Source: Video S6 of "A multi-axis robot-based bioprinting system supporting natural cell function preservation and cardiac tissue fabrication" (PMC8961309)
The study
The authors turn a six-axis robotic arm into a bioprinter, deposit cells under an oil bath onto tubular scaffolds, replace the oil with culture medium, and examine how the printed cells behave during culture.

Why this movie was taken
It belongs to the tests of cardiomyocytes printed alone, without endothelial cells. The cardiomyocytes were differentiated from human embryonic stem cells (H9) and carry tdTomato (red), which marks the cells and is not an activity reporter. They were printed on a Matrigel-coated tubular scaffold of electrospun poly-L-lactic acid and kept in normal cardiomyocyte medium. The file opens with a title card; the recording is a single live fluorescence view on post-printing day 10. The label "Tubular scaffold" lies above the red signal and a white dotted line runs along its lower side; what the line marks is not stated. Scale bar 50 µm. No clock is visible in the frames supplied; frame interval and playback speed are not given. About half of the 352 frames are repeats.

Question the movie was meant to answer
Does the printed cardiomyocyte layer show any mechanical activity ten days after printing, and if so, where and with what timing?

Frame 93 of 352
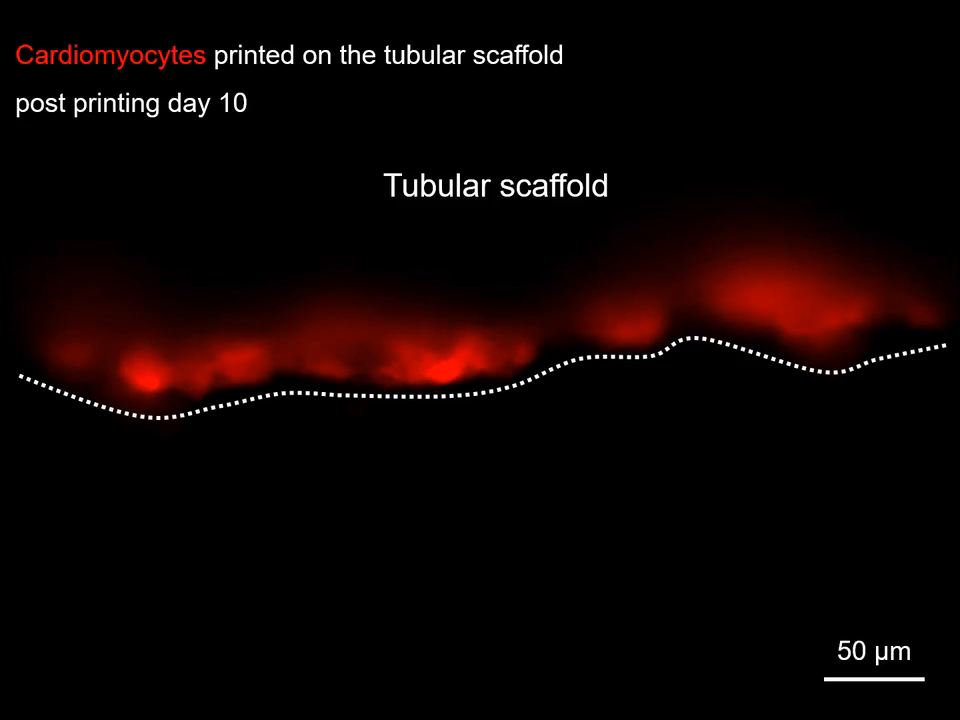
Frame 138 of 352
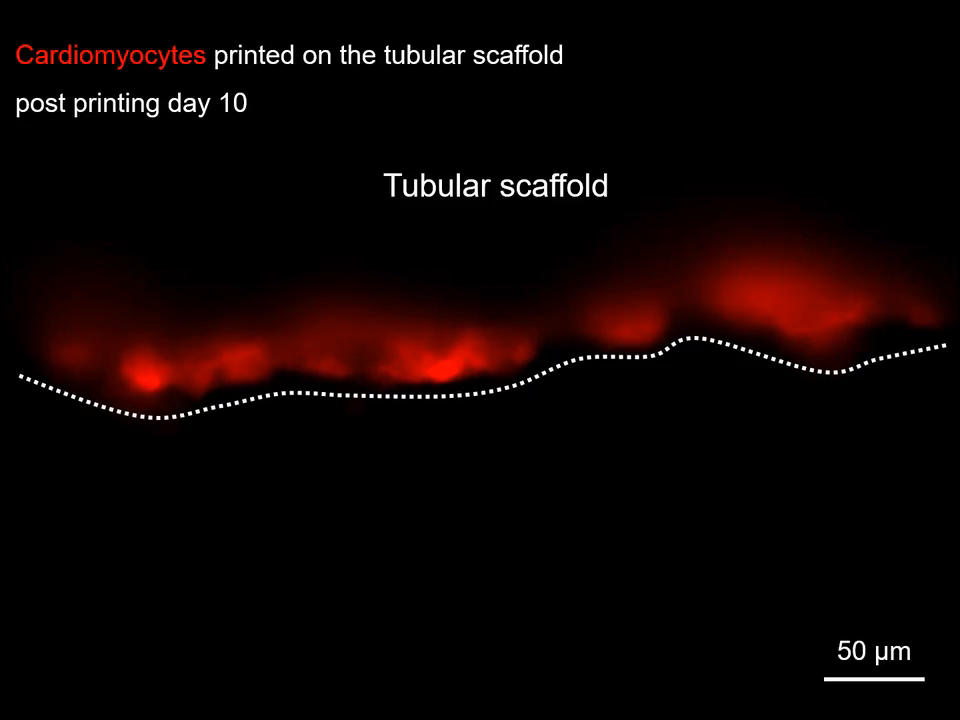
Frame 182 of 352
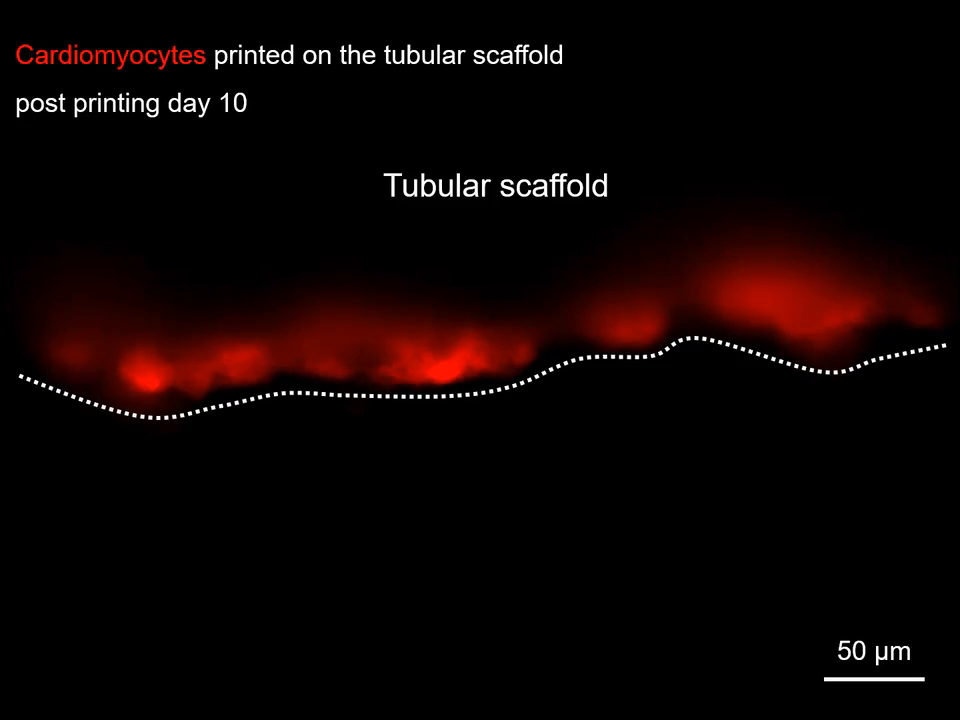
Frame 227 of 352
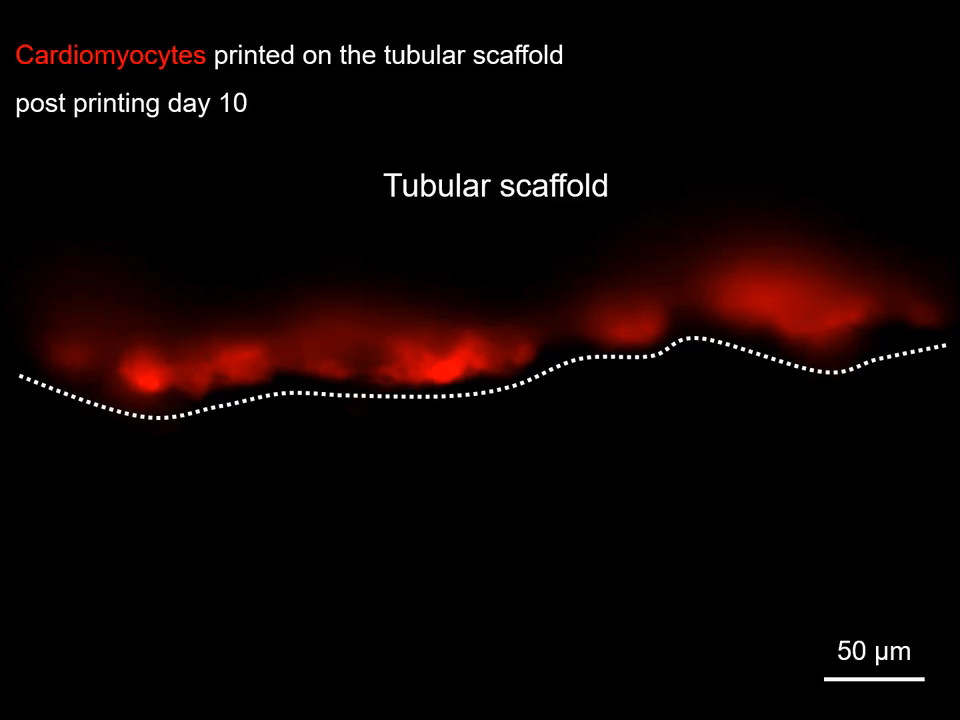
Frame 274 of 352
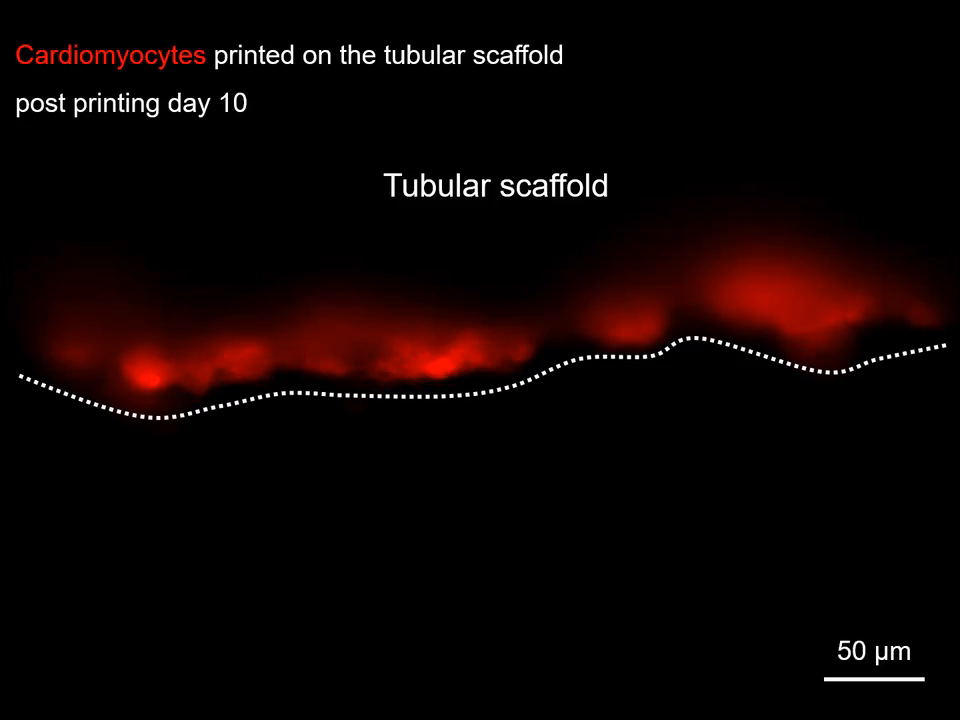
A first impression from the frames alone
The beat may be far more clock-like than its 9–15 frame spread suggests. The 24 pull onsets in the notes (63, 76, 86 ... 330, 341) fit a straight line of about 12.1 frames per beat, and no onset departs from it by more than about 2.5 frames. Errors do not accumulate: a long interval tends to be followed by a short one (13, 10, 13, 10, 15, 10 ...), with a lag-1 correlation I calculate as about -0.6. Reading errors around a steady clock should give about -0.5. Independent beat-to-beat variation should give about 0 and let the onsets wander further. Most of the irregularity therefore probably comes from held images, and the printed cells seem to follow one steady pacemaker with no visible slowing, pause or extra beat. The notes left the source of the spread open, and this analysis largely resolves it. A steady alias of a faster rhythm would look equally regular.

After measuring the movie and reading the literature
Printed heart cells beat steadily; jitter mostly held images
In one movie of printed heart cells, the uneven spacing of 24 beats is no larger than a steady beat would show when seen in only about three images per beat, so the cells probably beat regularly, but the film is too coarse to say how regularly.

What cannot be tested comes first: the movie has no capture times, so true rate and few-percent regularity are out of reach. Two results also go against a perfect clock. An exact line misses the image windows by 0.2-0.8 frame, more than perfect-clock simulations do, and the amplitude of partial pulls did not independently support sampling.

The layer does beat. One motion pattern holds 82% of the change. In this single movie, 24 of 24 pulls lie near a line of 12.11 frames per beat, residual SD 1.34, extremes -2.8 and +2.6. Three pulls have two steps; over all eight ways of timing them lag-1 runs from -0.54 to -0.70. The observation stands with a slightly loosened bound.

Why 9-15 frames? Only about three distinct images appear per beat, mostly held 2-8 frames. A perfect clock seen through those holds gives lag-1 -0.48 and interval SD 2.5, more than the observed 1.8. Shuffled intervals match the observed lag-1 in under 1% of runs in every reading. Likelihood peaks at a true variation of 0.1-5% and has dropped about 2 log units by 8-12% in all six variants. Independent 15% variation is disfavoured; 5-10% is not.

So holds probably cause most of the spread, and no pause or extra beat is seen. 'One pacemaker' is not shown. The right patch moves in phase with the long run once the dotted line is masked, which fits coupling, but also passive pulling, and origin cannot be timed. An alias is unlikely: 12.1 frames is the only good single-harmonic period above 2.1 frames, although richer waveforms fit shorter aliases, and the quick pull and slower release look normal.

Of three sister movies, S7 is regular (58, 61, 59), S9 has one long gap (53, 112, 57), and S8 is irregular (113, 81), so the method can see irregularity. They are different tissues with 3-4 beats each.

The paper says cells 'maintained rhythmic beating for at least 10 days' and cites this video; Figs 2 and 5, the graphical abstract and the supplement passages hold no trace or interval. Regular beating is ordinary: embryonic stem cell clusters have an interval CV of 0.020. This is a caution about reading timing from this file, not new biology.

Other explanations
1) Independent variation of about 15%, as raw intervals suggest. Against: interval order in 8 of 8 onset readings; residuals this small in 0 of 3,000 and 0 of 500 simulated runs. Probability 0.03.
2) Moderate real variation, CV 5-10%, under sampling noise. For: window misfit matches a simulated CV of 6% best (median 0.5 frame), and two of six likelihood variants put zero support on CV 0.1%. Against: residual SD this small in 0.3-2% of runs at CV 6-10%. Probability 0.2.
3) True long-short alternation. Odd and even intervals do not differ in any of 8 readings (p 0.16-0.91), though lag-2 is positive (0.26-0.49), as a switching alternation could give. A clock seen through holds gives a lag-1 as low 34% of the time. Probability 0.05.
4) Alias of a faster rhythm. For: fits with 2-3 harmonics cannot separate 2.18-3.27 frames from 12.1. Against: single-harmonic fit is unique above 2.1 frames; images run contracted, half-relaxed, relaxed. Both assume holds follow capture times. Probability 0.07.
5) Drift, bleaching or stage motion. Against: repeated fast pulls; far-right spot and gap move little vertically (0.3-0.5 px). Probability below 0.02.

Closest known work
Nearest: PMC6773847 (opened, passages): 21 beating human embryonic stem cell clusters, 1.30 Hz, interval CV 0.020. Same: regular spontaneous beat in this cell class. Differs: timed recordings of embryoid bodies, far more precise. What is left as new: only that a printed layer, in one movie, is compatible with such regularity.
PMC8178324 (opened, passages): hES cardiomyocyte clusters, mean intervals 0.75-3.9 s, interval CV from video. Differs: agarose wells, not printed.
PMC6004416 (not opened): microthreads filmed above 60 fps.
PMC5968354 (not opened): high-speed video of sinoatrial interval variability.

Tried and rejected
Amplitude versus residual: inconclusive. Relaxation-onset residual correlation 0.25: fits CV 0 to about 10%. First tracking of right patch and gap was spoiled by the dotted line; repeated with it masked. No mp4 in the sandbox, so no timestamps. A real recording degraded to S6's holds was not run, since sister movies have 3-4 beats; simulation stands in. S8's shift after frame 276 read as stage motion or drift, not a beat. One search for image holds inflating beat variability found nothing closer. My first draft said one reading allowed CV of 15%; a check shows a fall of about 3 log units there, so this was removed.

